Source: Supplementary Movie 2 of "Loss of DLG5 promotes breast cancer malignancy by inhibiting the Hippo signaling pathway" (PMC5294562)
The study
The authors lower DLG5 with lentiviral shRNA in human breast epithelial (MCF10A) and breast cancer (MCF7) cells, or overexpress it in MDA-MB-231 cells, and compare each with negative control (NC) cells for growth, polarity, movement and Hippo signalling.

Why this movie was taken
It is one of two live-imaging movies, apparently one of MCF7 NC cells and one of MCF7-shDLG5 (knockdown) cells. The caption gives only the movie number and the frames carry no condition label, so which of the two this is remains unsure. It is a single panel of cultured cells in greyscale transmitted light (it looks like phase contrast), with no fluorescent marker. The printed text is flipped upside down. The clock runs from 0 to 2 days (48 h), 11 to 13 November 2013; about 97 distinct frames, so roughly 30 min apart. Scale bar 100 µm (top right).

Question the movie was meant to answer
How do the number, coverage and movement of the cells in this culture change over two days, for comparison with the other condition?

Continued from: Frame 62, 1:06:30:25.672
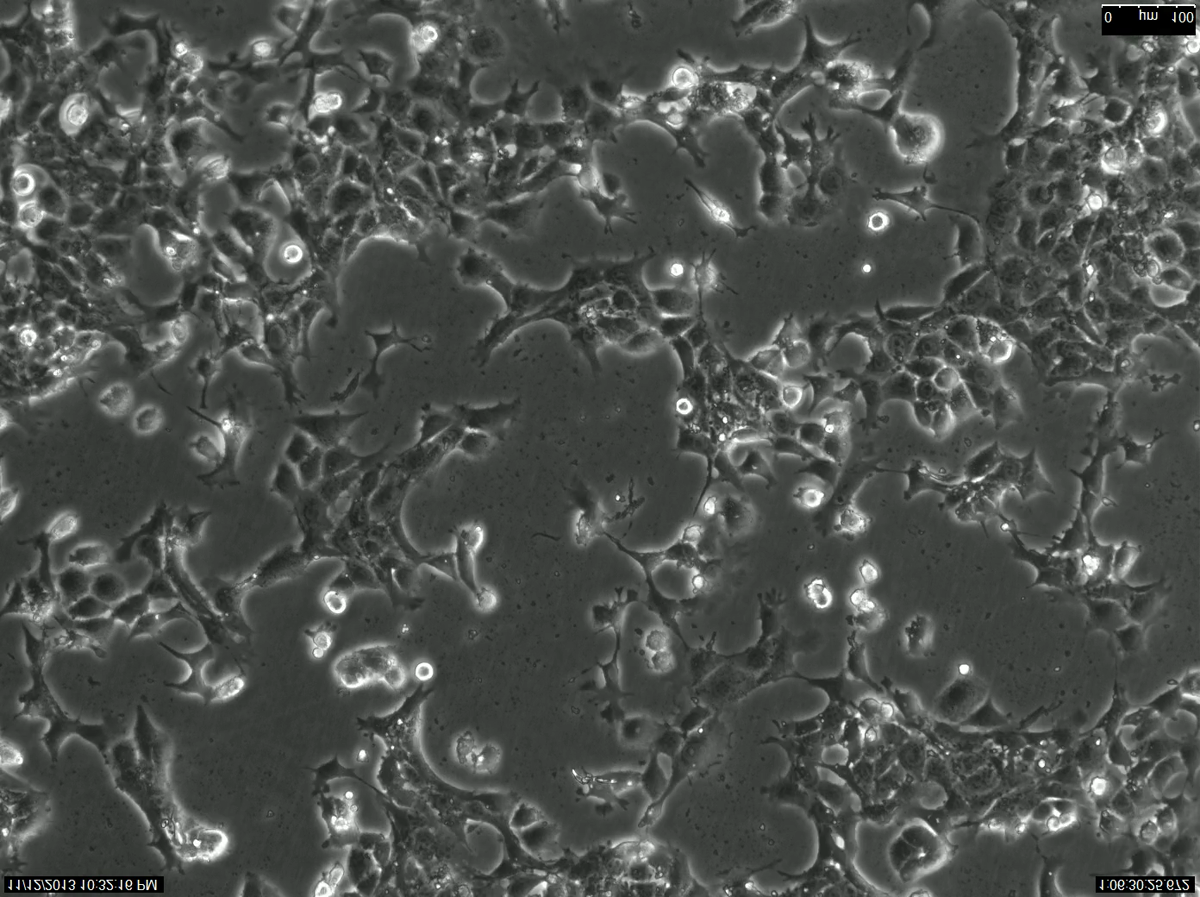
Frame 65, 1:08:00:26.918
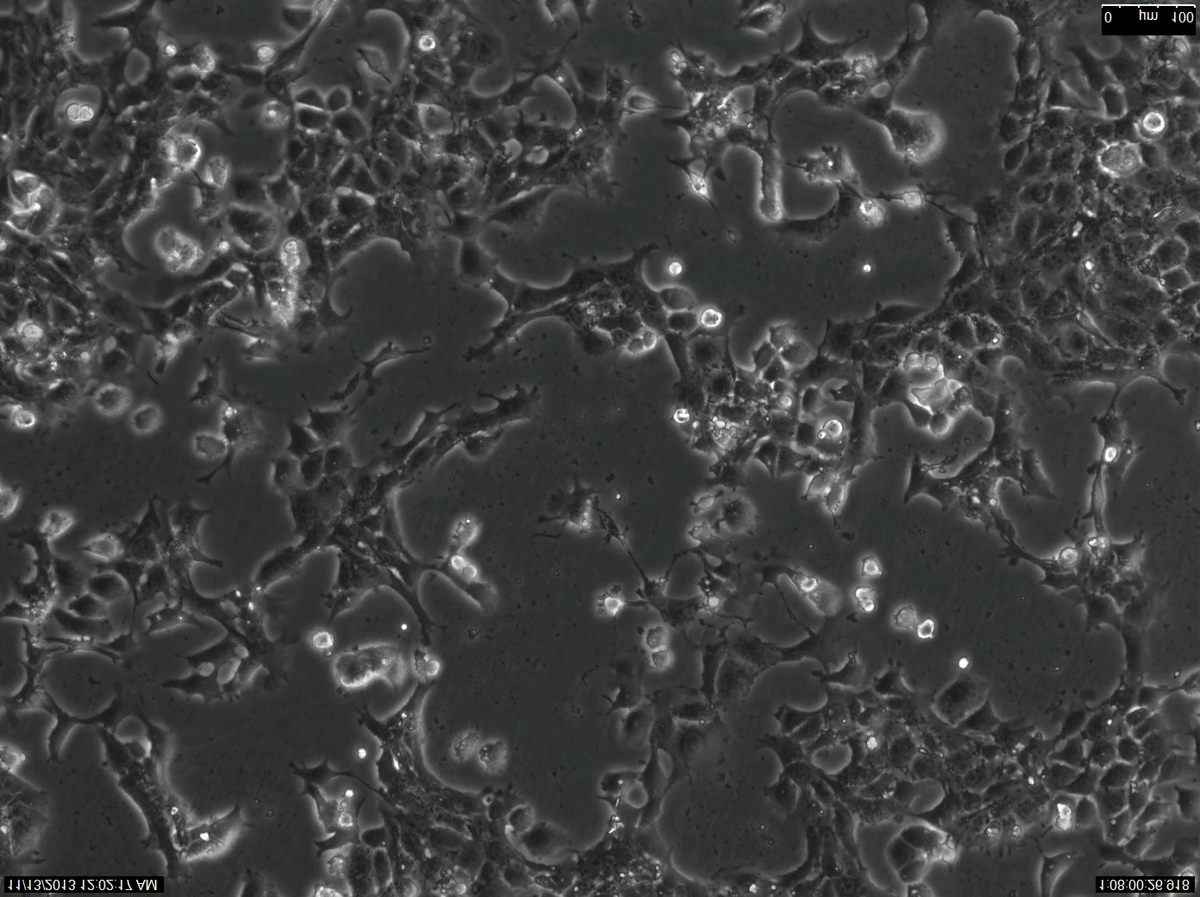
Cells are reaching new partners by crawling and by letting go of the dish behind them. Above the central cluster, a spindle-shaped cell moves back toward the top-centre island, leaving a small scrap of its trailing end behind by 31.5 h, so traction at its front probably tore its rear adhesions. Nearby, a long-isolated round cell puts out processes by 32 h and links toward the upper-right sheet. An elongated cell spans the space between that sheet and the central cluster, and an arm grows from the sheet's hanging cluster to the group below.

In the central cluster's upper group, a bright sphere at 31.5 h gives way to two adjoining cells by 32 h, probably a division. Beside it, a spiky cell has become a tight sphere, possibly entering mitosis. The tight pair right of the central star-shaped group closes into one rounded body at 31 h, then by 32 h gives way to a flat cell with a small bright sphere attached. It could therefore still spread, but I cannot count two healthy daughters. The upper-left network withdraws its lower fringe and bunches up, probably through actomyosin contraction; even so, coverage reaches about 63%.

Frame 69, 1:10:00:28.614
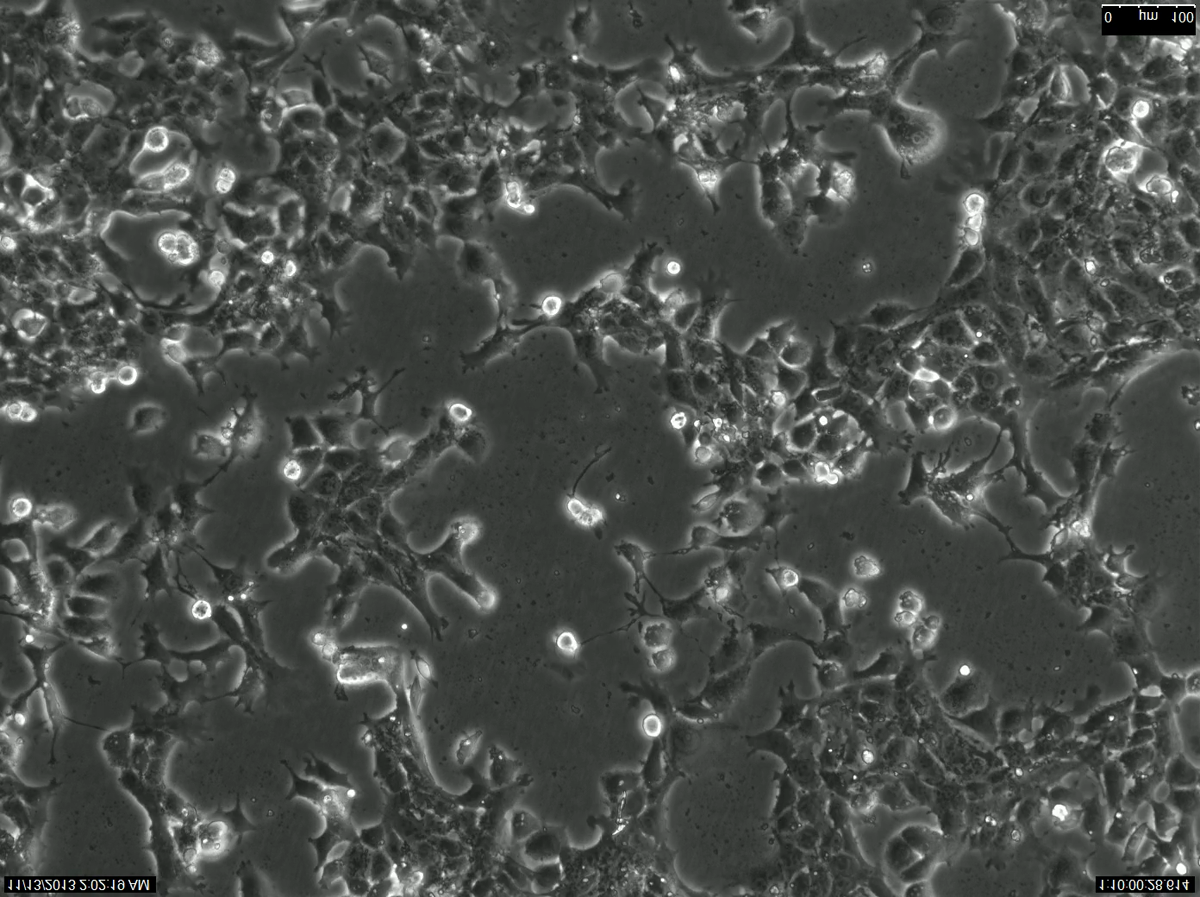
Scattered cells round up in several islands, probably because some are entering mitosis, although a local loss of adhesion would look similar. Tight, bright spheres stand out at 34 h on the central cluster's left arm, both edges of the left-centre island and the strand below the central cluster. Across the field rounded cells are no commoner than in the preceding hours, so this is steady turnover rather than a shared wave. The isolated star-shaped cell between these islands still has its processes at 33.5 h, then becomes a compact, lobed body trailing a thin fibre. Such retraction fibres fit mitotic rounding but do not prove it. Below the central cluster, the compact pair present since about 26 h still has not spread, yet both members stay attached and keep their form.

Contraction also undoes links: the bridge from the top-centre island to the upper-right sheet fails by 34 h, and the left-centre island's long upper arm withdraws within the last half hour. In the upper-left sheet, a bare gap widens around a rounded clump, while the piled column beside it flattens. Coverage gains only one or two percentage points, among its slowest stretches.

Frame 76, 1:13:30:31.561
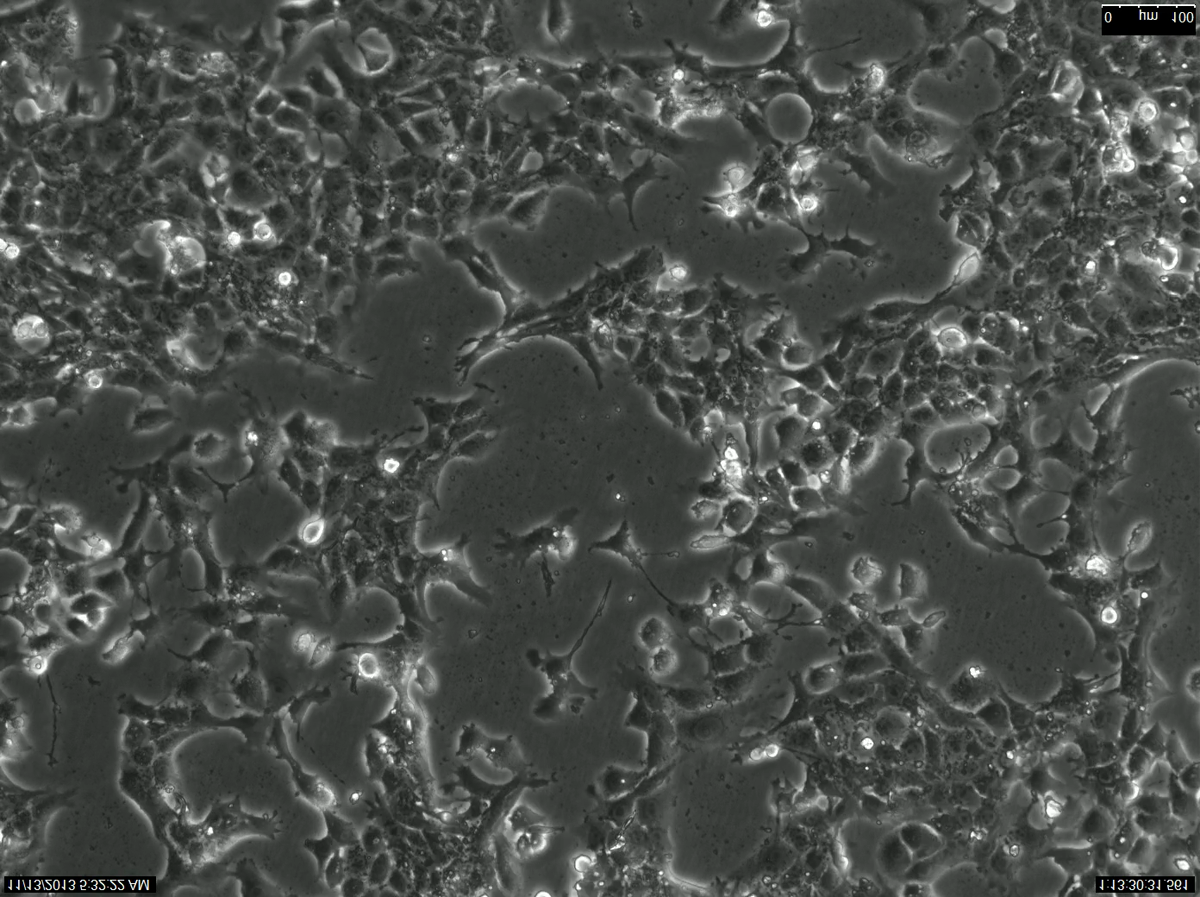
Most cells that rounded near 34 h are spreading again, which favours mitosis over a lasting loss of adhesion. The isolated star-shaped cell stays rounded for about two hours, until 36 h, then respreads as a broad branched body, probably after dividing, though I cannot count its daughters. Below it, a tight sphere elongates and puts out processes from about 35 h; at 36 h a small bright sphere adjoins its flattened part, and by 37.5 h it is a branched, two-lobed body. This may be a division, but I cannot separate two daughters. One sphere on the left-centre island's upper edge instead stays small and tight from 34.5 to 37.5 h, longer than normal mitosis usually takes, so it may be arrested, detaching or dying.

Within the upper-left sheet, cells largely close the bare gap around the rounded clump by about 35 h, probably by protrusion and junctional tension. The left-centre island has fused with its left neighbours into a network enclosing small patches of dish, and the upper-left sheet now bridges to the central cluster's arm. In the upper-right sheet's hanging cluster, bright cells flatten into closely apposed polygons.

Cells still leave: several elongated ones break away from the top-centre island by about 37 h. Even so, coverage climbs from about 64 to 71%, through spreading, merging and probably new daughters.

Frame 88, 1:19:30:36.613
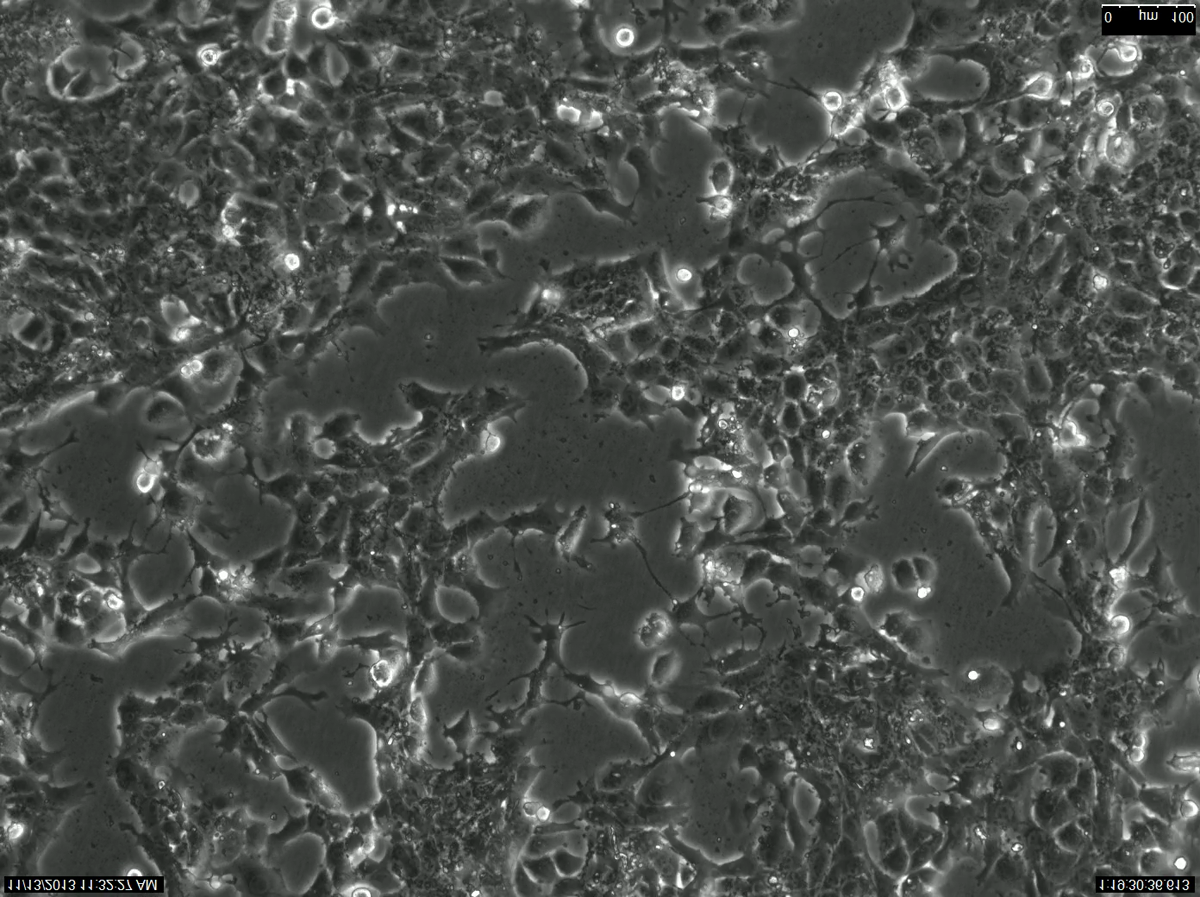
Migration and division are now dividing the bare spaces into smaller enclosed patches. Between the top-centre island and the upper-right sheet, cells stretch across the gap between about 40.5 and 42.5 h; by 43.5 h their strands close a ring of neighbours around one star-shaped cell with long, thin processes. The central star-shaped cells also link into the surrounding network.

A local group of bright spheres appears along the central cluster's right side and lower edge at about 41.5 h. Most are gone by 43.5 h, leaving closely packed polygonal cells. In the space below, a flat cell rounds at 40.5 h, elongates at 41.5 h and is two flat, closely apposed cells by 43.5 h, a convincing division. The long-compact pair is alive too: its upper member, never widely spread, becomes a tight sphere at 41.5 h and a bright doublet at 42.5 h, then settles as a lobed body by 43.5 h. This fits a division some 16 h after the pair itself appeared.

Attachment still fails locally: cells around the oval gap below the upper-right sheet part by 39.5 h, and the upper-left sheet loses its bridge to the central cluster's arm. Coverage rises to about 79%.

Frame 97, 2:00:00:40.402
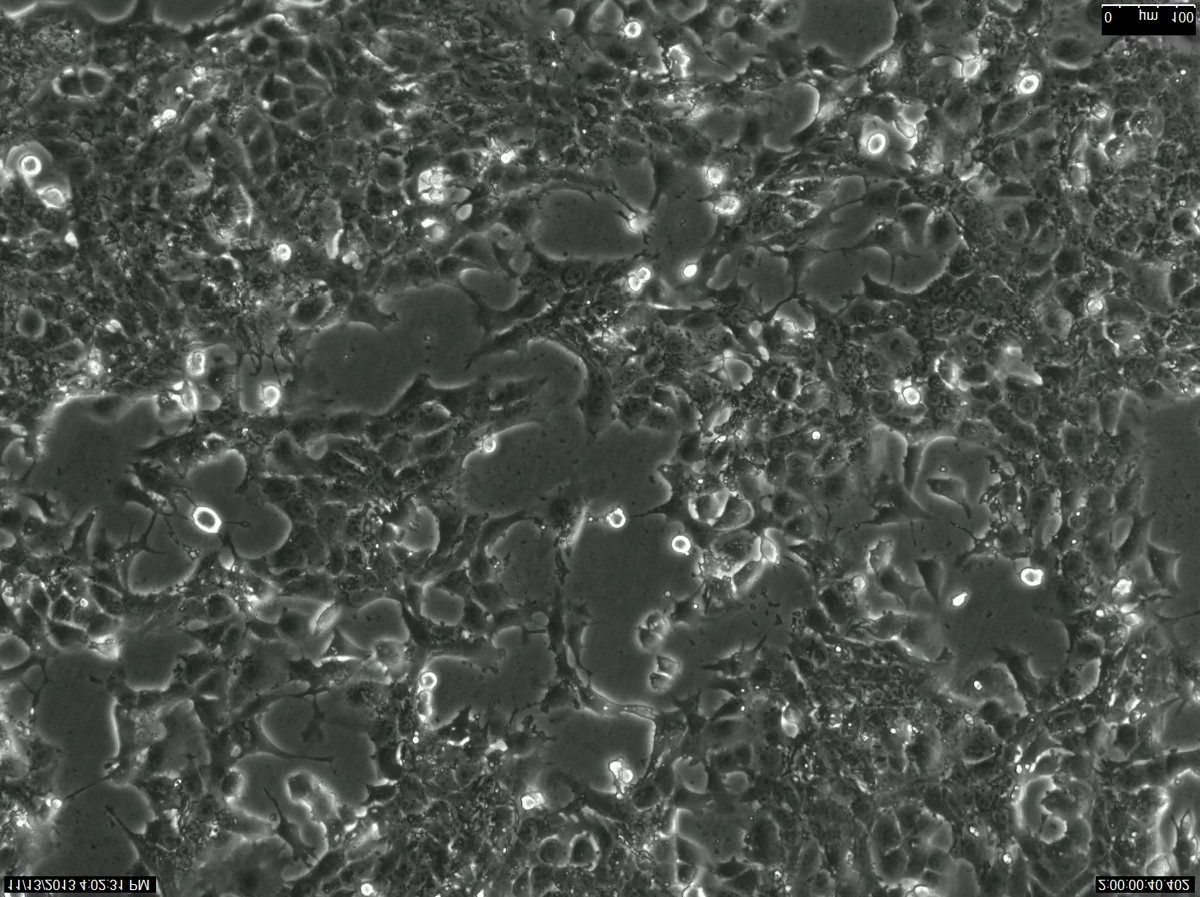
The culture ends more crowded but not confluent, as cells fill bare patches from their edges and also crawl across them. Between the upper-right sheet and the large lower-right island, advancing cells narrow the upper gap. The flat pair within it separates and becomes angular by about 45.5 h, as expected if traction pulled the cells apart. The ring around the star-shaped cell fills and splits into smaller openings, while a cord of cells subdivides the central space.

Left of the right-hand gap, a sphere at 46 h becomes a lobed group by 46.5 h and gives way to flatter cells by 48 h, probably a division. An isolated sphere at left with thin fibres may be entering mitosis. The lower member of the long-compact pair becomes a tight sphere at 46–46.5 h, is lobed at 47 h and shows a sharp boundary between two halves at 48 h; the upper member now shows a similar boundary. Two compact cells have thus probably become four without first spreading widely.

Over two days, spreading, migration and division raised coverage from about a fifth to more than four-fifths of the dish without stable sealing. Movement slows as space runs out, from an average of about 5 µm per half hour in the first day to between 2 and 3 µm in the last 12 h. This movie alone cannot identify the DLG5 condition or Hippo activity.

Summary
These breast cells build a sheet by balancing integrin-based spreading and actomyosin traction against cell-cell adhesion, while division adds cells. At the start, many rounded cells and clumps were poorly spread. Until about 14 h, attachment, spreading and island fusion explained most of the added coverage; clumps opened into flat groups, so adhesion to the dish overtook cohesion. Plausible mitotic rounding appeared from about 13.5 h, and a clear doublet that respread at 17–18 h. Contacts stayed reversible: a long cord parted near 18 h, bridges failed and re-formed, and a spindle-shaped cell left the upper-right sheet near 26 h and later rejoined it. Coverage nevertheless rose almost steadily, by about 1.2–1.4 percentage points per hour, because spreading elsewhere outweighed each local retraction. Rounding was scattered through the second day and mostly resolved into spread or closely packed cells, favouring mitosis. By 48 h, crowded sheets and cords enclosed bare patches, but the culture had not sealed.

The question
This movie answers it partly. Cells cover about 21% of the field at 0 h, 38% at 14.5 h, 60% at 30.5 h and 84% at 48 h. Halos inflate these values a little, and another choice of edge changes them by two to five points. Cell number clearly rises, since dense polygonal cells fill areas that were bare and several divisions are traceable, but immigration could contribute and I made no cell count. Movement is mostly short-range crawling and contact exchange, without an obvious shared direction: about 5 µm per half hour in the first day, falling to 2–3 µm in the last 12 h.

The paper's other movie, recorded nine days later, shows separate islands that stay compact. Their coverage only doubles, from about 16 to 33%, against a fourfold rise here, and their steps average about half as long in the first day. Growth and movement therefore differ strongly, but that culture starts sparser, each condition has one field, and neither is labelled. I would guess that this movie is the knockdown; nothing here reports DLG5 or YAP/TAZ.

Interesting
A cell below the central cluster became a compact pair at 25–26 h. Neither member spread widely, yet the upper rounded and split at 41.5–42.5 h and the lower near 46–47 h. I am fairly sure both divided. Division without wide spreading or a large island would be notable, since spreading and crowding both feed into YAP/TAZ control; an H2B-fluorescent reporter with a YAP reporter would test whether such cells keep YAP in the nucleus.

Many bare patches keep smooth, concave borders between anchored cells, and bridges recoil when they fail. This suggests edge tension, perhaps carried by actomyosin cables, that opposes sealing. I am fairly sure of tension and unsure of its structure. Laser cutting, myosin imaging and low-dose blebbistatin would test it.

Some rounded cells do not resolve. One sphere on the left-centre island stayed tight from 34.5 to about 41.5 h while neighbours flattened. Mitotic arrest, detachment or slow death could explain it; I am sure of the delay, not its cause. Viability and caspase dyes with a mitotic marker would separate these.

